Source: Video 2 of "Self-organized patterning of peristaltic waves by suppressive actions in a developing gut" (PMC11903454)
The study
The authors film caeca, paired blind-ended tubes at the midgut-hindgut border, dissected from chicken embryos at several ages, and ask how the sites where peristaltic waves originate are positioned along the tube. A spontaneous contraction at an origin is called active; one caused by a passing wave is called passive.

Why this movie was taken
It is part of the basic description of intact caeca. One embryonic day 12 (E12) caecum, separated from the main gut tract but not cut into pieces, moves freely in culture medium at 36 °C. No fluorescent marker is described for this experiment. Single panel, proximal left, distal right. The dashed line probably marks the border between the thinner proximal and thicker distal portions (not labelled). Images were acquired every 1 s; the printed clock, apparently min:s, runs 00:00 to 09:51. No scale bar.

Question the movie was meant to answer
Where along the caecum do contractions start, how often, and do they travel?

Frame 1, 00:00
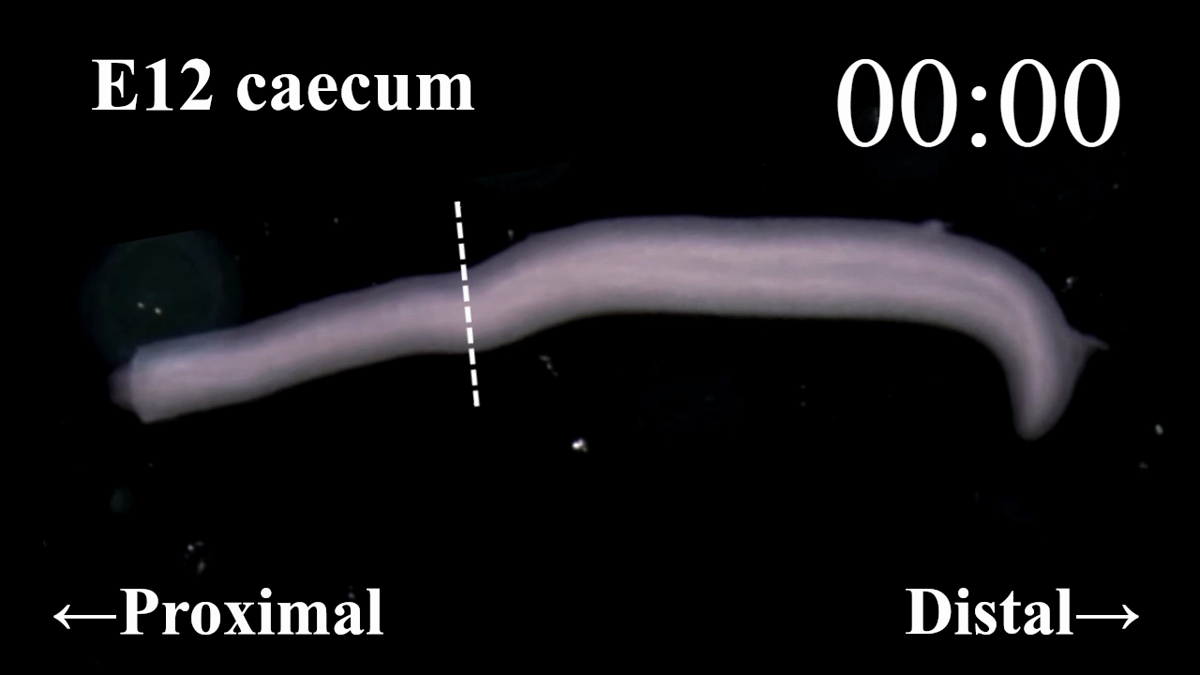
The caecum is a blind-ended gut tube: an inner epithelium around a lumen, then mesenchyme, a sleeve of mainly circular smooth muscle and an outer serosa. When a ring of circular muscle contracts, the tube narrows there, and if neighbouring muscle is excited in turn, the constriction travels as a peristaltic wave. In younger chick embryos (E7 and E9) these waves need calcium entry but not nerve activity (PMC5319669). At E12 in the jejunum, blocking nerves leaves the number of waves much the same but shifts where they start (PMC8874353), although muscle with a refractory period could position origins by itself (PMC9465477). Interstitial cells of Cajal probably take over pacing as they mature.

Cut off from the main tract, this caecum can receive no wave from midgut or hindgut, so any contraction must begin within its own wall. E12 caeca are known to keep up their waves after such separation (PMC8874353). The movie can show where origins lie, how regularly they fire and whether their waves spread, meet or activate other origins passively.

At this moment the wall appears relaxed or between waves: both margins run smoothly, with no ring of constriction. The step in calibre near the dashed line, from slender proximal to thicker distal portion, probably reflects regional anatomy, and the hooked, tapering blind tip may be resting curvature. Faint lengthwise bands distally may be the lumen or mucosal folds.

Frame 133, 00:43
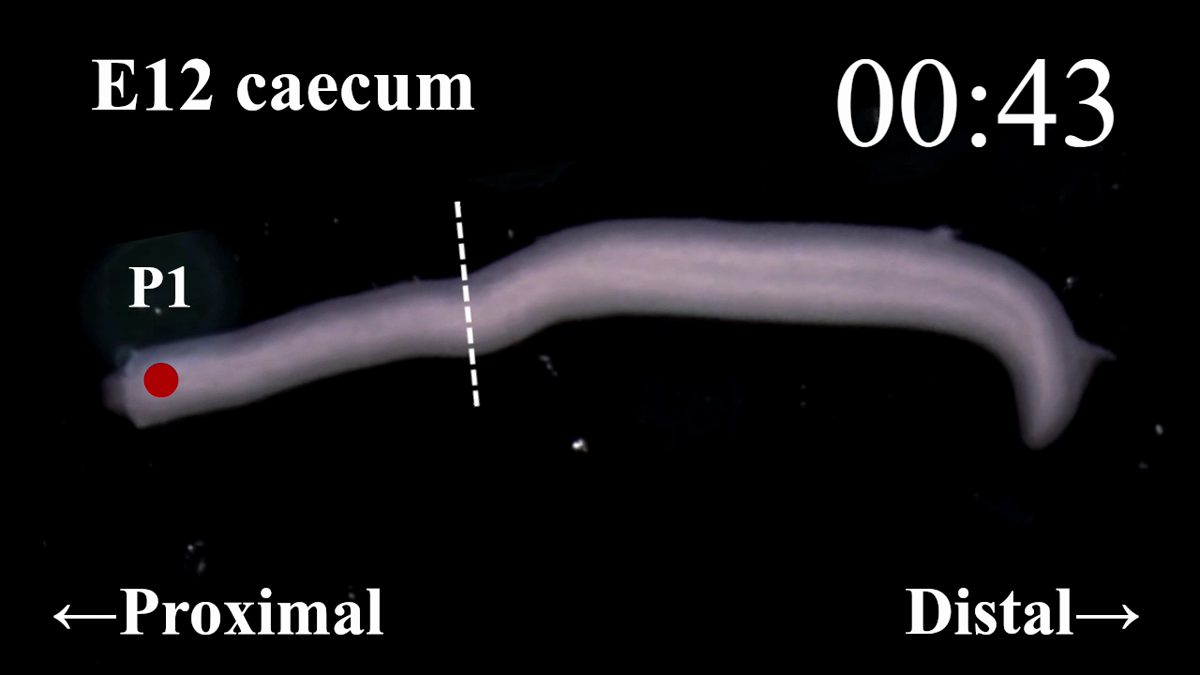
The caecum fires a peristaltic wave from its proximal end. At about 00:18, as the authors mark P1 beside the cut, a ring of circular muscle tightens there and narrows the tube by about a tenth. With the main tract removed, this is a spontaneous, active contraction, though injury at the cut might raise local excitability.

The ring then moves away from the cut at a steady pace, about a quarter of the proximal tube's width each second. The wall ahead of it is full and the wall behind refills within several seconds. This is what coupled smooth muscle cells would produce if each stretch depolarised the next and then relaxed. The ring crosses the dashed border at about 00:37 without losing depth, and by 00:43 it lies in the bend just beyond it.

The cut end is pushed outward at about 00:22, just after the muscle beside it squeezes, and then draws back. The distal shaft and hook first tip slightly away from the hooked side as the ring reaches the border, then start to swing back as it enters the bend. That movement is probably driven by the ring itself. The thick shaft ahead of it keeps its calibre.

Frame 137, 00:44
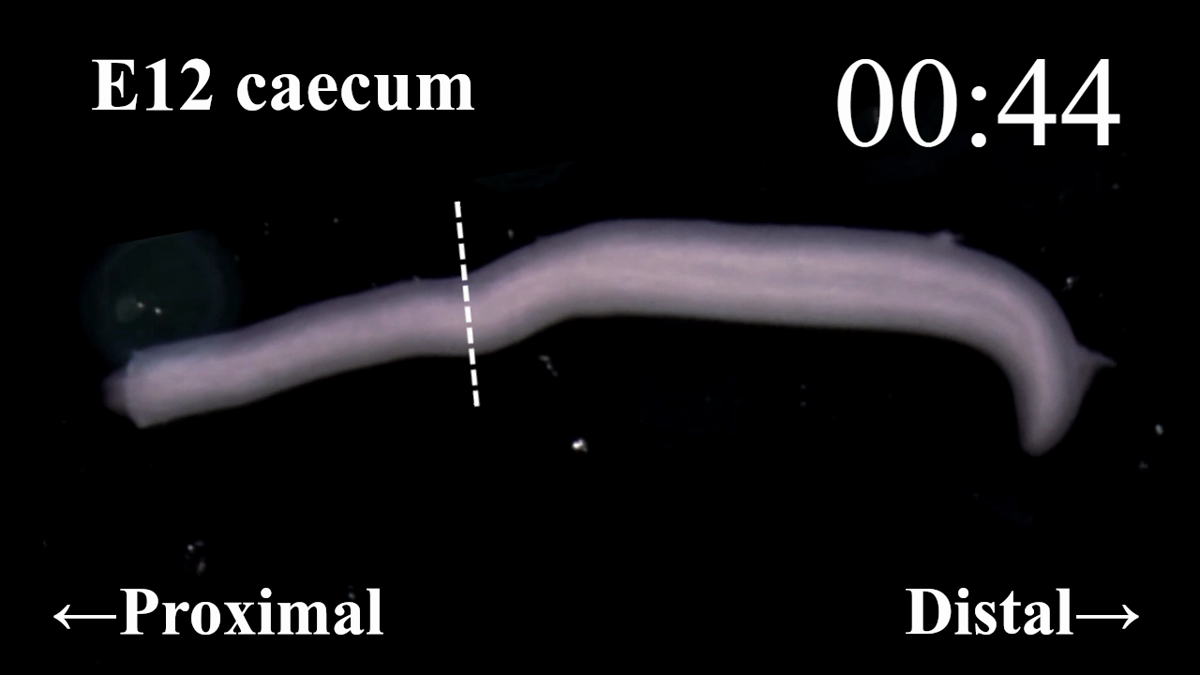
The caecum's first wave is still travelling, now in the bend just distal to the border. In one second the ring advances only about a quarter of the proximal tube's width, so the constriction looks nearly unchanged. The thick shaft and hook continue to swing slightly toward the hooked side, as the narrowed muscle in the bend angles the rest of the tube.

The authors remove the P1 mark at 00:44–00:45, some 27 s after it appeared. The muscle at P1 relaxed long before that: the proximal wall beside the cut had already refilled within several seconds of firing. The mark's onset therefore times the start of a wave at this origin, but its duration does not measure how long the muscle contracts, nor when the wave ends. Proximal muscle behind the ring is outwardly relaxed and probably regaining excitability, while the distal muscle ahead has yet to be recruited.

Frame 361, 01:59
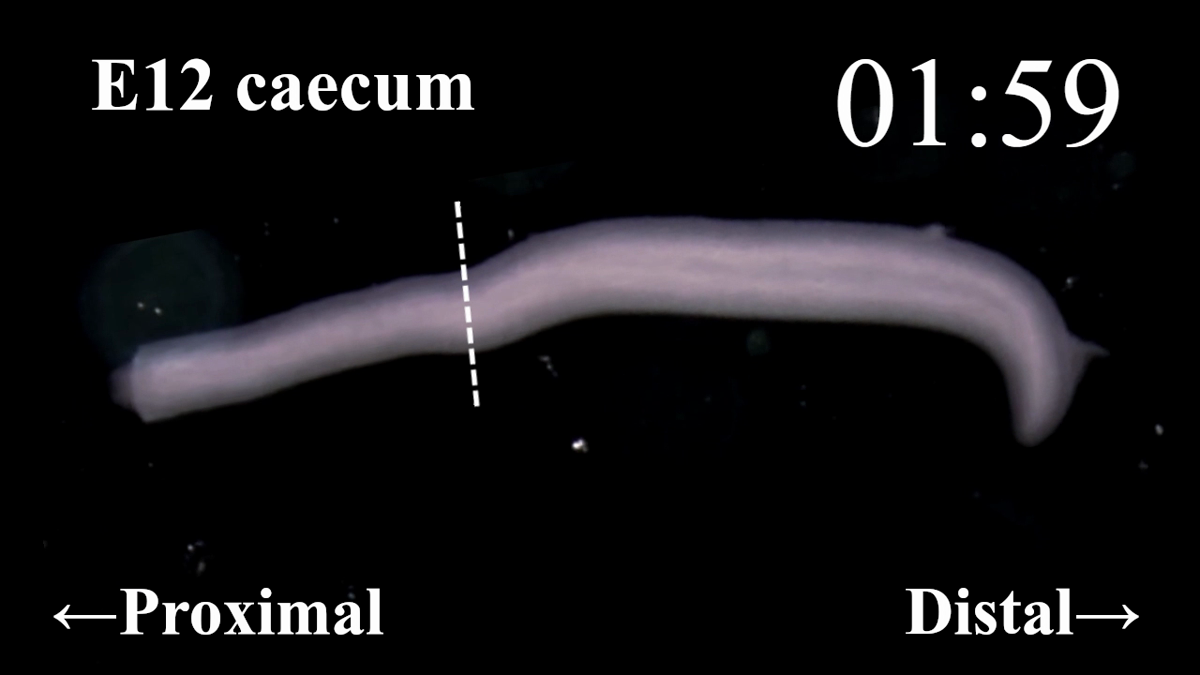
The caecum's first wave dies out soon after entering the thick portion, and the whole tube then falls silent. The ring travels on to about a fifth of the way along the distal portion, keeps most of its depth until about 00:45, then vanishes by 00:50. It does not reach the mid-shaft or the tip. The cells there may have been too weakly excited to pass the wave on: thicker, newly recruited muscle presents a larger load, or coupling or excitability may be lower there. The movie does not distinguish these.

After that no ring appears anywhere and no origin is marked for more than a minute. The distal wall keeps its calibre and its lengthwise bands. The shaft, which swung toward its hooked side as the ring passed through the bend, peaks at about 00:46 and then settles back slowly, and the cut end and tip drift to rest. This is elastic recovery of a free tube rather than new contraction.

Such a long pause after one wave suggests that at this stage firing is sparse, with P1 needing either long recovery or a chance trigger.

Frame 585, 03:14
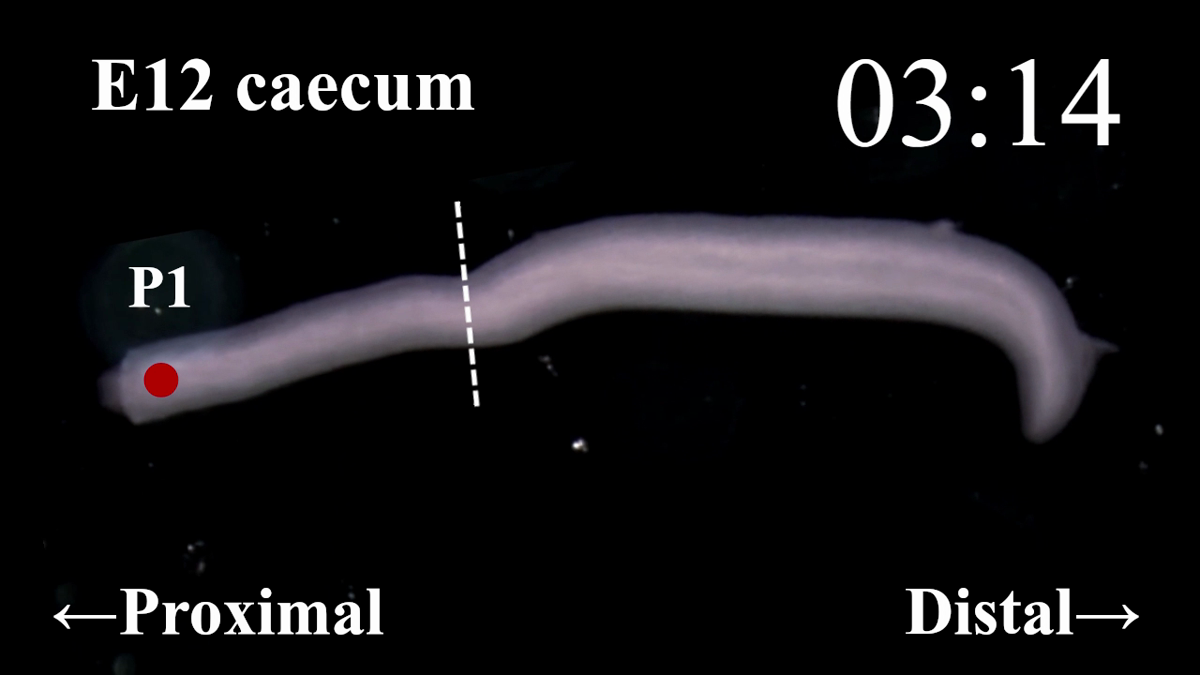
The caecum's proximal origin fires twice, and the first of these waves travels much farther than the one before. P1 contracts at about 02:20, some two minutes after its first firing. The ring crosses the border at about 02:38 and keeps its full depth, about a tenth of the tube's width, until roughly a quarter of the way along the thick portion. There it becomes a shallow dimple of a few per cent, which still moves on at much the same pace and enters the hook shortly before 03:14. Conduction therefore continues although the squeeze has weakened, so excitation and force are partly separate here.

P1 fires again at 02:54, only about 34 s later, and this ring reaches the border at 03:14. The proximal muscle had recovered fully, since the new ring is equally deep and fast. With intervals of about two minutes and then half a minute, pacing is irregular.

The cut end is pushed outward within seconds of each firing. The distal shaft's sway toward its hooked side at about 02:48 comes as the ring passes through the bend beyond the border, so it follows from the wave.

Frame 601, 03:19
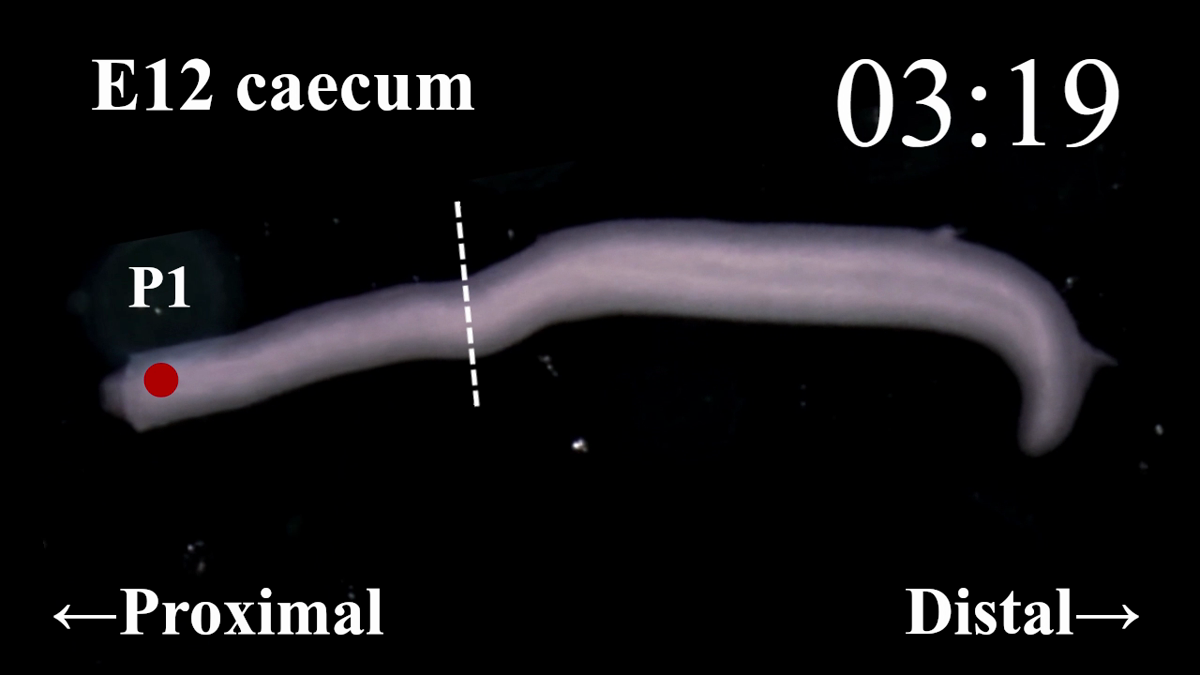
The caecum now carries two waves at once. P1's third wave crosses the border at about 03:14 and by 03:19 lies about a tube's width beyond it, still narrowing the wall by about a tenth, so the proximal contraction does enter the thick portion. The slimmer wall just beyond the dashed line is this ring.

At the same time the faint remainder of the second wave is in the blind tip. The end of the hook narrows and becomes more finger-like, without any similar change in the shaft between the two rings. Circular muscle in the tip is therefore responding to excitation that left P1 almost a minute earlier. This is a passive contraction in the authors' sense, caused by an arriving wave.

The shaft swings toward its hooked side as the third ring moves into the bend, as it did with the first two waves. The cut end draws back inward while P1 is still marked, because the muscle beside it has long since relaxed and the mark outlasts the contraction.

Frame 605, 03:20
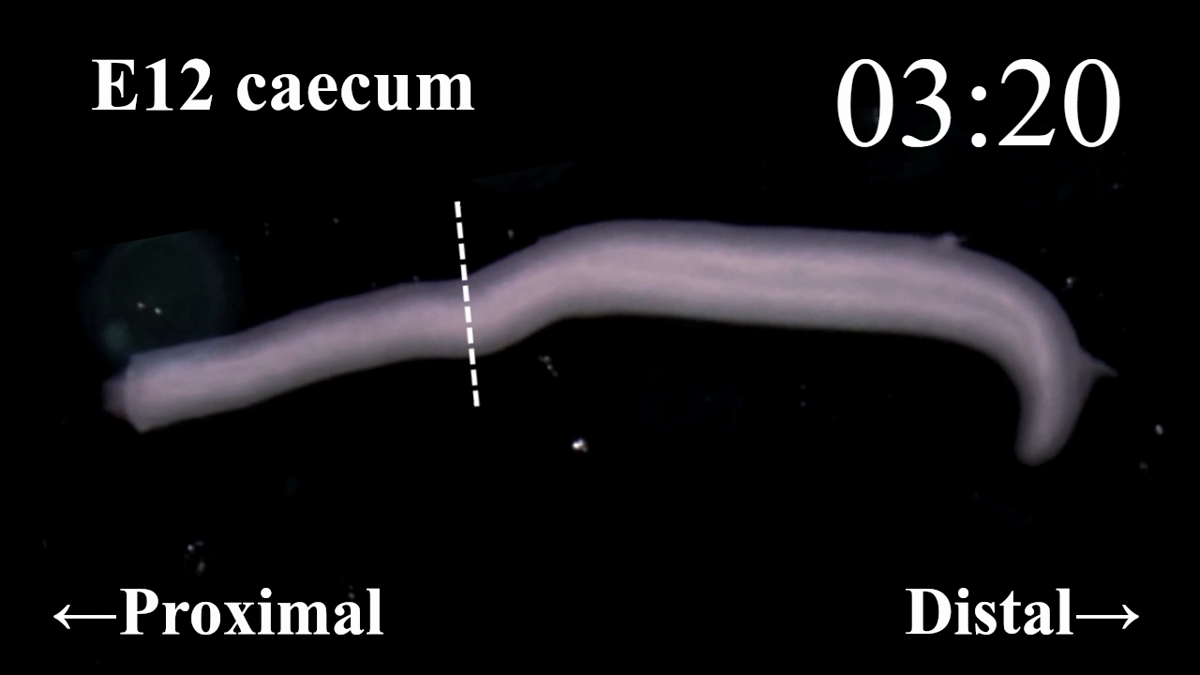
The caecum's third wave continues through the bend just beyond the border, and the thick shaft swings with it. The constriction has moved only a short step in this second. The displacement is almost nil at the border and grows toward the blind tip, whose shape hardly changes, so the shaft behaves as a lever turned by the narrowed bend. This is the same movement that accompanied the first two waves as they passed here. Unequal tightening of circular muscle on the two sides of a curved tube would turn it this way, as would straightening of the bend where it is squeezed.

The authors remove the P1 mark, again about 27 s after it appeared, as with the two earlier firings. That equal duration is a fixed display time, while the muscle at P1 itself contracts for only several seconds. The proximal wall behind the ring is already full, so it is in recovery.

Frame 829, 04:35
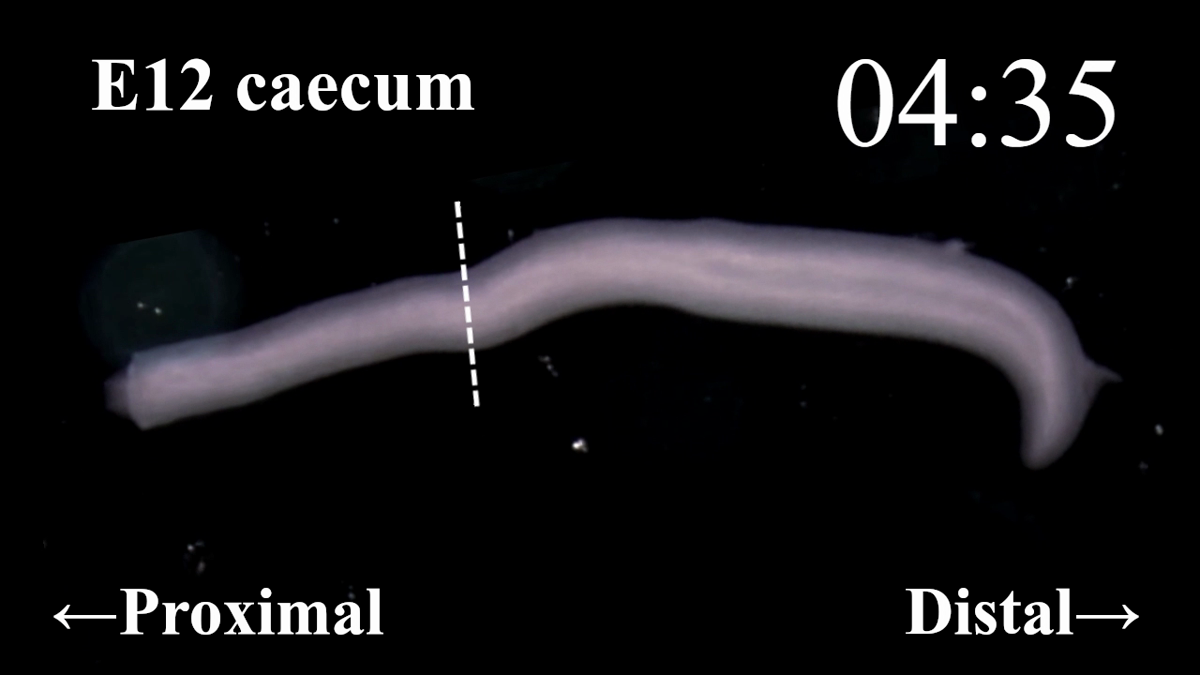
The caecum sends contraction well into its thick distal portion, and the two waves of this interval differ in how well they hold their strength. The third wave keeps its full depth about a third of the way along the distal portion, until about 03:28. It then weakens steadily as it moves, from about a tenth to a few per cent of the tube's width, and fades near the start of the hook by about 03:46. The slight unevenness of the shaft margin at 03:33 is this ring passing.

After a pause, P1 fires again at about 04:04, 70 s after its previous firing. Its ring crosses the border at about 04:21 and by 04:35 sits roughly a third of the way along the thick portion, at full depth. The margin on the hooked side is drawn inward, with a step beyond it, and the lengthwise bands crowd together, as tightening circular muscle would produce. The ring can be followed continuously from P1, so a separate distal origin is not needed.

The shaft swings quickly toward its hooked side as each ring passes the bend beyond the border, then drifts back.

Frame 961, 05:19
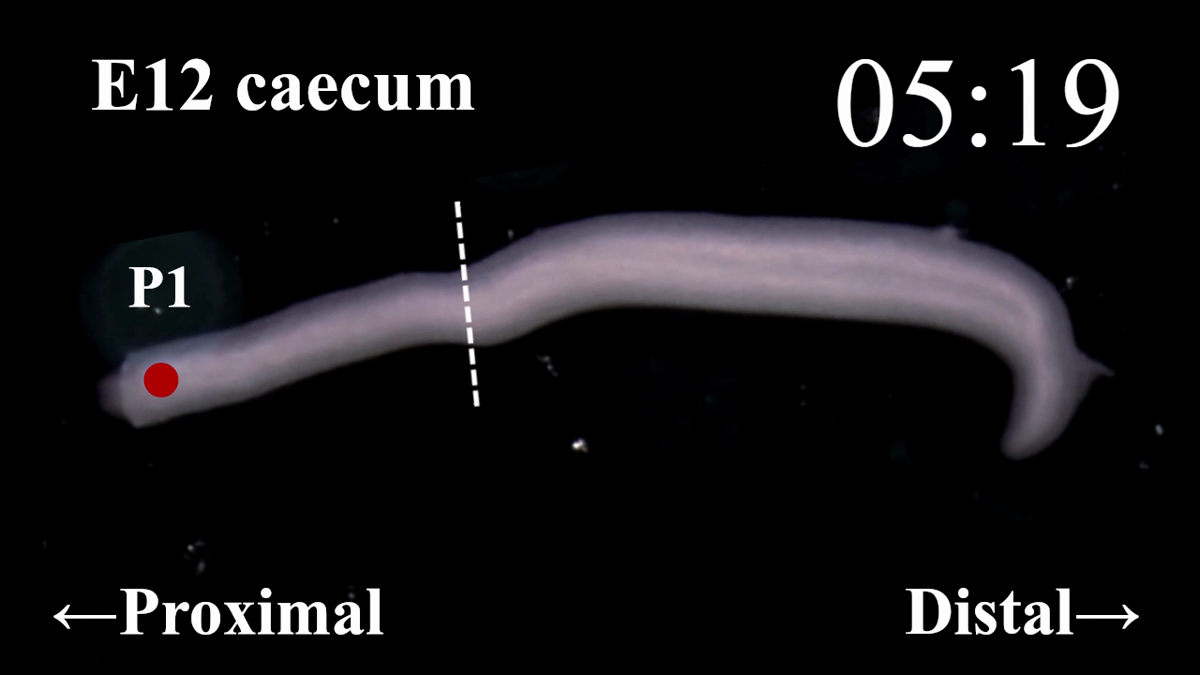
The caecum's fourth wave runs the whole length of the tube, from the cut to the hooked tip. The ring leaves the site it held at 04:35, passes the middle of the thick shaft at about 04:40, where the margins are uneven, and enters the hook at about 04:50. It loses some depth on the way but remains distinct. Each stretch refills gradually behind it as its muscle relaxes. When the ring passes through the hook, between about 04:50 and 04:57, the blind tip curls inward by roughly ten degrees and then largely holds that posture. The curl is therefore the wave's arrival in curved muscle. The journey from P1 takes a little over 50 s.

P1 fires its fifth time at about 05:02, nearly a minute after the fourth. The ring moves through the proximal portion as a slim stretch with a step ahead of it, and by 05:19 it is at the border. The intervals so far, about 120, 34, 70 and 58 s, are irregular. The distal shaft ahead of the new ring is smooth.

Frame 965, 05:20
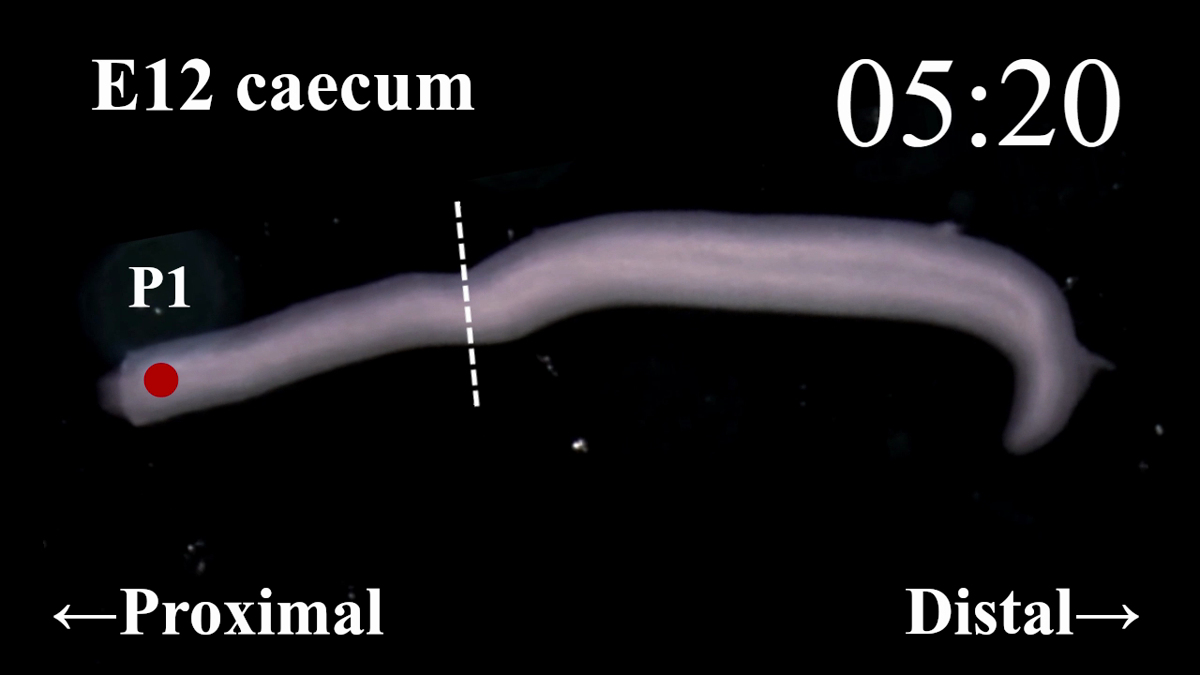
The caecum's fifth wave is arriving at the border. The ring that left P1 about 18 s earlier has reached the dashed line at full depth, about a tenth of the tube's width, and sharpens the notch in the upper margin there. In one second it advances by only about a quarter of the proximal tube's width, so the frames look alike. Whether excitation will pass into the thicker muscle cannot yet be told.

The thick distal portion tilts very slightly away from its hooked side, most at the blind tip, while its calibre, lengthwise bands and curl are unchanged. Earlier waves gave the same small tilt as their rings reached the border, before the larger swing toward the hooked side once they entered the bend. The tilt therefore marks the ring's position rather than activity of the distal muscle, which shows no tightening of its own. P1 stays marked, although the wall beside it has already refilled.

